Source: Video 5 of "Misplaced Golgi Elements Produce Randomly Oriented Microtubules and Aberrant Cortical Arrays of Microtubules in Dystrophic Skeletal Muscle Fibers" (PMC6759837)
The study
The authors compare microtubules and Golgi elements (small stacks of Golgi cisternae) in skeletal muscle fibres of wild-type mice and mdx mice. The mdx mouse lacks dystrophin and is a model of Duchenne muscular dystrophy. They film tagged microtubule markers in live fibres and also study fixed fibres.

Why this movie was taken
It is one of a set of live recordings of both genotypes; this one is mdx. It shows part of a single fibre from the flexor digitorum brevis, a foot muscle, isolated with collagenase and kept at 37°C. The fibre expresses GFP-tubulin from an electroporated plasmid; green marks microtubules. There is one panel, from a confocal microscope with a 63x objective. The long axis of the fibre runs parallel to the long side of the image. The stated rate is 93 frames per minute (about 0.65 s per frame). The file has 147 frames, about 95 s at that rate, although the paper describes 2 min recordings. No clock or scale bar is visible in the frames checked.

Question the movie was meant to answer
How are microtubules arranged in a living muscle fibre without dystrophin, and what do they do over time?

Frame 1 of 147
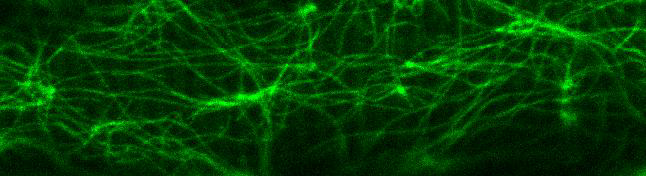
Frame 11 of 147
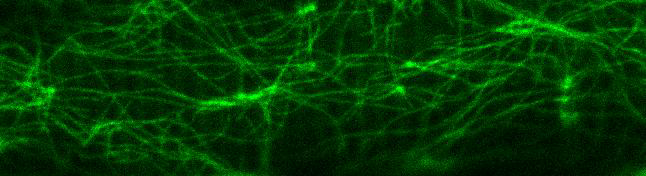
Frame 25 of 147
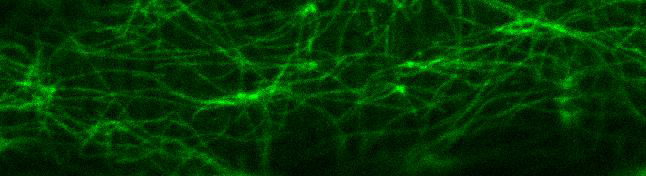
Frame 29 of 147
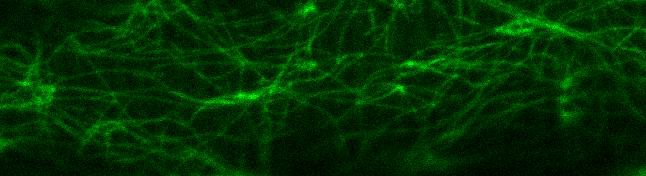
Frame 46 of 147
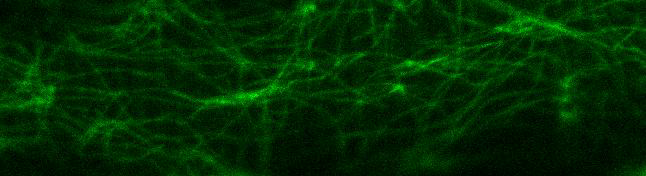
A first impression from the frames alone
The focus loses its transverse link in at least two steps, with a possible partial return along the same path. Seen: a bright strand spans from the focus to the thick bundle in frames 1 to 9. It drops sharply by 11 to 13 and is barely traceable at 21 to 26. A thinner, shorter strand on nearly the same path is visible again at 29 to 34 and is gone by 38 to 46. The notes describe only one retreat, in the later interval. Inference: the link held several microtubules that were lost one after another, or one regrew from the focus after the first loss. Regrowth from the focus along the old path would be the closest thing here to evidence that the site starts or rescues microtubules. Focus drift is a competing cause, but the first drop happens while the thick bundle beside it stays bright.

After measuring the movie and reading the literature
A muscle microtubule link shrinks in two steps
In one living muscle fibre lacking dystrophin, one link between a bright spot and a nearby bundle is lost in two successive retreats toward the spot, the second at the ordinary speed of microtubule shrinkage; whether a short piece also regrew in between cannot be settled from this movie.

First, what does not hold or cannot be run. The suspected regrowth at frames 29-34 is neither shown nor excluded. Which filament end is which, and whether this focus is a Golgi element, are untested: the movie has no end marker or Golgi marker. The evidence is one link at one focus in one fibre.

What is seen: the strand joining the focus to the thick bundle is lost in two separate retreats. A brighter part near the focus goes between frames 6 and 12, in 18 of 18 rows, and a moving front fits better than a loss all at once. The remaining part then retreats from the bundle to the focus between frames 28 and 42, in 28 of 28 rows, at 15.3 um/min with my estimated pixel size. The paper's mdx shrinkage is 14.0 um/min. Four normalisations give 14.9-15.5 um/min, a local brightness correction gives 15.1, and none of 577 random paths shows such a front. Drift is below one pixel, the first loss is local, and the strand stays absent when the field brightens later. The first front is faster, 18-27 um/min, and pauses, so it may itself hold more than one end.

The 'return' depends on how brightness is corrected. Raw counts do not rise, and the surroundings dim more, so the strand stands out better. Upward steps appear in 0 of 19 rows raw and 2 of 19 against the field median. Against the bundle or the lower foci they appear in 9 and 8 of 19, ordered outward at 7.4-8.9 um/min, close to the paper's growth speed of 8.6. After a local gain and offset correction 6 of 19 remain, all within about 1 um of the focus, weaker than most of the second loss and within the scatter of other pixels. The test has limited power for slow, late growth. I put a short regrowth at about 20%. The strand was not lost and remade as a whole: its second part is continuous through frames 13-28.

Retreats toward foci occur at 16 of 39 foci here, 9 of 31 in Video 4 (mdx) and 8 of 26 in Video 2 (wild type), against 6, 2 and 3 at random origins and none in shuffled frames. In Video 2 outward-moving losses are as common (7), so no direction claim is made there.

The nearest paper is the source itself. It tabulates shrinkage and shows kymographs of unstable microtubules; this focus lies outside the Fig 2E crop, and Fig 4 and Suppl Figs 1-3 give no time course of it. Only the single example is new, so the finding scores low.

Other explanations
(a) Short regrowth from the focus around frames 22-30, reaching about y 65 (roughly 1 um): for, 6-9 of 19 rows in outward order at 7.4-8.9 um/min, near the paper's mdx growth 8.6 um/min; against, no raw gain (0/19), 2/19 by field median, excess within the scatter of other pixels, size below most of the second loss. The step test is weak for slow late growth: a growing end started at frame 24 or 26 at 1 px/frame is found in only 6 of 14 rows at 8 counts, against 9/14 when started at frame 20. About 20%. (b) Regrowth of the whole strand: y 56-60 is continuously occupied and no new front reaches it; under 5%. (c) Focus or bleaching as sole cause of the losses: the field dims and softens to 0.56-0.6 sharpness by frames 46-57, but row-ordered fronts, 0/577 random paths and no return at 65-95 speak against; about 3%. (d) Sideways sliding or detachment: lateral kymographs show it ending in place; about 4%. (e) Severing near the bundle then shrinkage: not separable from catastrophe here.

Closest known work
PMC6759837 (opened, source; nearest): same event class, shrinkage and growth speeds, repeated growth from one origin in the WT kymograph; it does not show this strand. Left as new: only this single example. PMC4639703 (opened, passages): review of Golgi-derived microtubules; nucleation and CLASP-promoted rescue, no such strand in the passages read. PMC10171867 (opened, passages): nucleation sites and EB3 in FDB fibres; no retreat kymograph in the passages read. PMC3812964 (Oddoux et al. 2013): tried, not in the open collection, not read.

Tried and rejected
My first reading that the return was simply not real: withdrawn, since it rested on raw and field-median values, and bundle, lower-foci and local gain/offset corrections show 9/19, 8/19 and 6/19 upward rows. My first repeat count by overlapping rays: replaced by counts of foci with random and shuffled controls, where Video 2 shows no direction bias. A top-end change at y 42-44, frames 10-12, abuts the bundle and was not assigned. Five literature searches gave no closer paper.

